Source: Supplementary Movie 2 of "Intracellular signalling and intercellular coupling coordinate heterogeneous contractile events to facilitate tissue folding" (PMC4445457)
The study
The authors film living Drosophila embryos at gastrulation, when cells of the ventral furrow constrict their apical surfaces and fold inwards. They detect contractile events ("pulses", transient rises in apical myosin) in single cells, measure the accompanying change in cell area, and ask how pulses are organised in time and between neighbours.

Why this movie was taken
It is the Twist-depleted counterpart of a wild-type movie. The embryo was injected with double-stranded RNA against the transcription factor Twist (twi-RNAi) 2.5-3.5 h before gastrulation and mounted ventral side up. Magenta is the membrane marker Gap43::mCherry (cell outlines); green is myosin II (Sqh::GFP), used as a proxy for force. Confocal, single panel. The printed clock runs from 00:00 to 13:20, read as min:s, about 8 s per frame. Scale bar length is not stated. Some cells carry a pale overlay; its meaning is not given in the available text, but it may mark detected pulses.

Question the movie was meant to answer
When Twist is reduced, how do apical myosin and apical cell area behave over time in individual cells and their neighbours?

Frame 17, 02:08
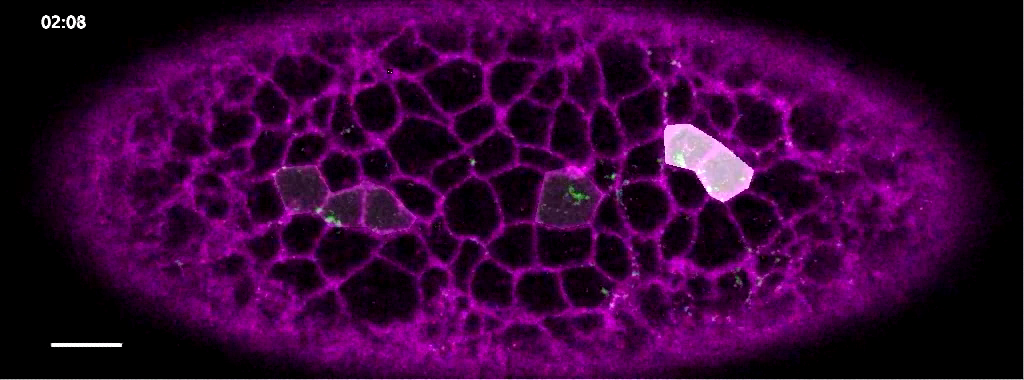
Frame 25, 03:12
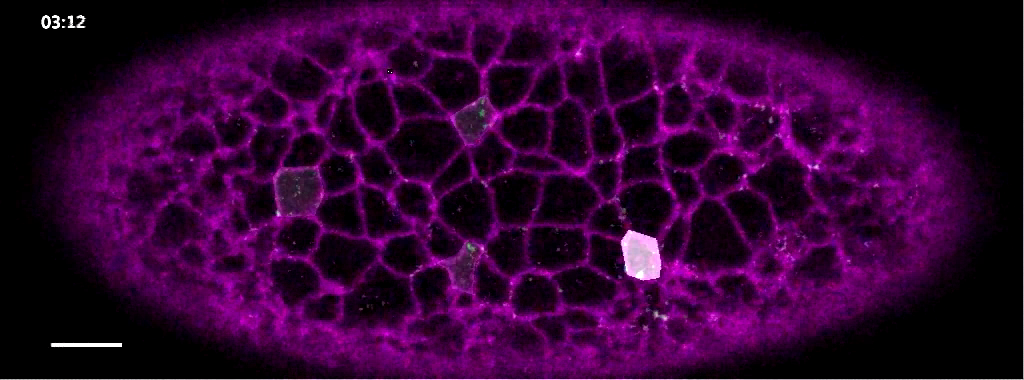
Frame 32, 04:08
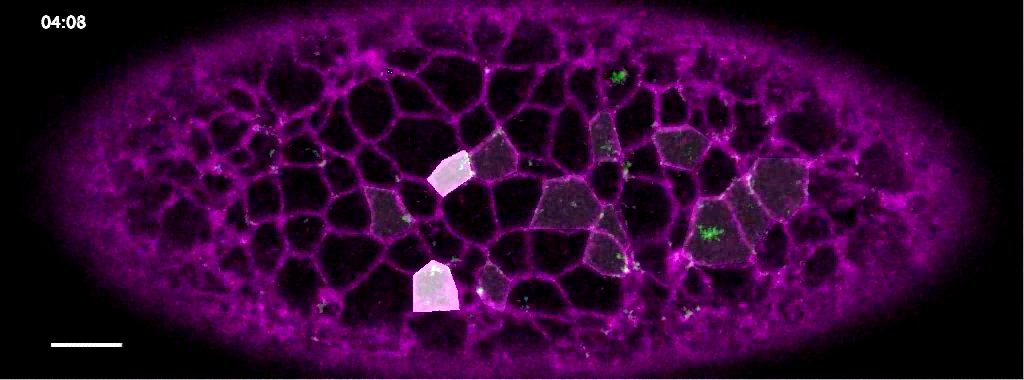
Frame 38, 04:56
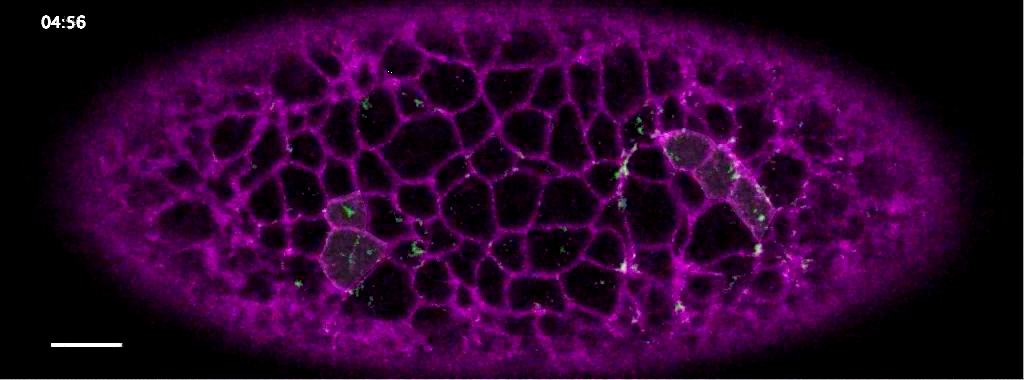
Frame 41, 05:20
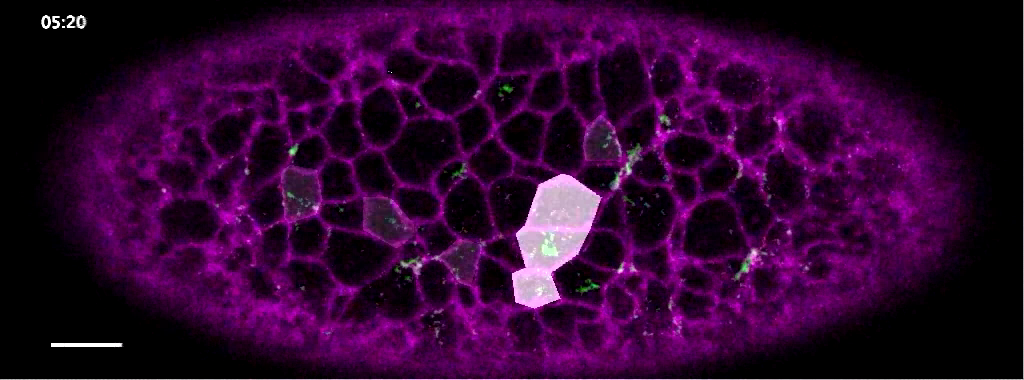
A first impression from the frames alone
One apparent cell fires repeatedly for most of the movie and changes from reversing its pulses to keeping them. Seen: a cell at almost the same place relative to its neighbours is active around 01:44-02:16, 03:44-04:08, 05:20-06:32, 06:48-07:04, 07:36-08:08, 08:56-09:36, 10:00-11:12 and 11:36-12:40. The first dense cluster leaves the apex at its starting width. After strongly filled pulses from 08:56 onward it ends at about half its area. The notes treat these bouts mostly as separate episodes. Inference: if this is one cell, it shows that ratcheting is a state a cell can acquire after many failed pulses rather than a fixed property of some cells. Residual Twist product building up, a load shed by softened neighbours, or geometry (a smaller apex concentrates the same myosin) could each cause the switch. It was also strongly filled around 05:20-06:24 and pale afterwards, so the change is not a single clean step.

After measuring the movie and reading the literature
One Twist-depleted cell goes from relaxing to shrinking
One cell in a Twist-depleted fly embryo relaxes fully after its first two contractions yet ends at a bit under half its starting size, a history shared in rough form by only 2 of 25 repeat-contracting cells, while 2 of 25 do the reverse.

Ventral cells of the fly embryo shrink their outer surface in bursts. A burst that is kept is called ratcheted; one that relaxes is not. The first reader saw one cell in a Twist-depleted embryo fire many times and change from losing its shrinkage to keeping it.

The tests that would raise this to a rule failed or could not be run. Across 118 bouts retention does not rise with time or pulse number. The rough pattern occurs in 2 of 25 repeat-firing cells and its reverse in 2 of 25. There is no second Twist-depleted movie and no Twist or Rok readout.

What is seen is one real cell. Tracking holds its outline through all 101 frames. After its first two bouts its area returns to about 3040 px. It then falls to about 2560, re-expands fully after bout 58-62, drops to 2248, 1531 and 1030, and is back up to 1332 when the movie ends. So there is net keeping late, with one full reversal inside it and an unfinished relaxation at the end. Its own trend has p 0.011, but 0.075 once the choice of the best of 25 cells is allowed for. Its five bright bouts are rarer under shuffling (2 of 1000 runs), which counts against pure chance. A weak trend shared by the 25 cells (p 0.09) also remains possible.

'Strongly filled' describes an overlay painted by the authors, not myosin. Bright bouts keep more area than pale ones, so bright probably means ratcheted, though it covers only 19% of bouts here. Myosin peaked as high in the first, reversed bout as in most later ones. Myosin left between bouts did rise, to 4th of 58 cells.

The cause is untested. Neighbouring pulses looked promising in this cell, but over 146 bouts they do not go with retention, and bright bouts have exactly the expected number of pulsing neighbours (1.26 and 1.26). Geometry and myosin density show no link either. These nulls are weak, since my measures also miss small effects the paper reports with more pulses.

The source paper already states that ratcheting is a state single wild-type cells enter, and that Twist depletion removes the bias so that cells move both ways. Its embryo-by-embryo curves for Twist depletion show the classes overlapping in time. Only this cell's individual history is new. My verdict: a true, ordinary single-cell history, most likely a favourable order of mixed pulses.

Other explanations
1. Acquired intrinsic ratchet, for instance residual Twist (about 20%). For: between-bout myosin climbs in this cell. Against: end myosin density does not go with shrinkage over 58 cells (rho -0.14, p 0.31); the cell re-expands while green is high; twi-RNAi Rok forms no stable foci and its level stays flat. Untested: Twist level.

2. Neighbour support ('corset'), as the main cause (about 10%). For: in this cell pulsing neighbours were 0.0 and 0.2 in the two reversed bouts and 1.4-2.4 later. Against, in this movie: over 146 bouts in 30 cells net change does not go with pulsing neighbours (rho 0.10, p 0.25) nor with the excess over time-matched cells (rho 0.12, p 0.15); bright bouts have 1.26 neighbours against 1.26 expected (p 0.65 against pale); and this cell's most retained bout 76-85 had 1.40 against 1.40 expected. My first version gave this 45%; I lowered it. The paper does find modest enrichment with far more pulses.

3. Geometry (smaller apex concentrates myosin), about 5%. Against: density during a bout does not go with net change over 119 bouts (rho -0.08, p 0.41).

4. Different cells merged by eye: excluded for this cell, under 3%.

5. Focus or bleaching as cause of the shrinkage: under 5%; its six neighbours changed area both ways.

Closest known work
PMC4445457 (source, opened): nearest. Same movie, same idea that ratcheting is a state single cells enter. It reports the biased switch for wild type and its loss in twi-RNAi as probabilities over 381 cells. Left as new: only the written-out history of one cell.

PMC7403717 (passages read): beta-H-spectrin, Twist-dependent, needed for ratcheting; knockdown cells pulse without stabilising, like twist mutants. Same failed ratchet; the passages read describe no single-cell recovery.

PMC8284804 (abstract opening only): mechanical feedback between constricting ventral cells; bears on the neighbour rival.

PMC10602173 (abstract opening only): model of pulsing and cell-to-cell myosin fluctuation.

PMC10171865 (abstract opening only): ratchet-like constriction in mouse gastrulation.

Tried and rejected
First watershed: over-segmented early frames. Second: area biased low under bright overlay; replaced. Opening-corrected green: inflated by overlay noise (484 to 47074 in one frame); replaced by green minus red, safe only outside overlays. Drivers of retention tested and not found: time, bout number, peak, mean and post-bout myosin density (119 bouts), pulsing neighbours (146 bouts). My measure does not recover the paper's persistence or neighbour effects, which are small in twi-RNAi, so these nulls are weak. Counter-example cell 99 tracks poorly in late crops and is dropped; 156 tracks acceptably, starts bright, then has mixed bouts (net -0.21, 0.11, 0.06, -0.28, -0.23). Wild-type cell-level order: segmentation fails, not used.

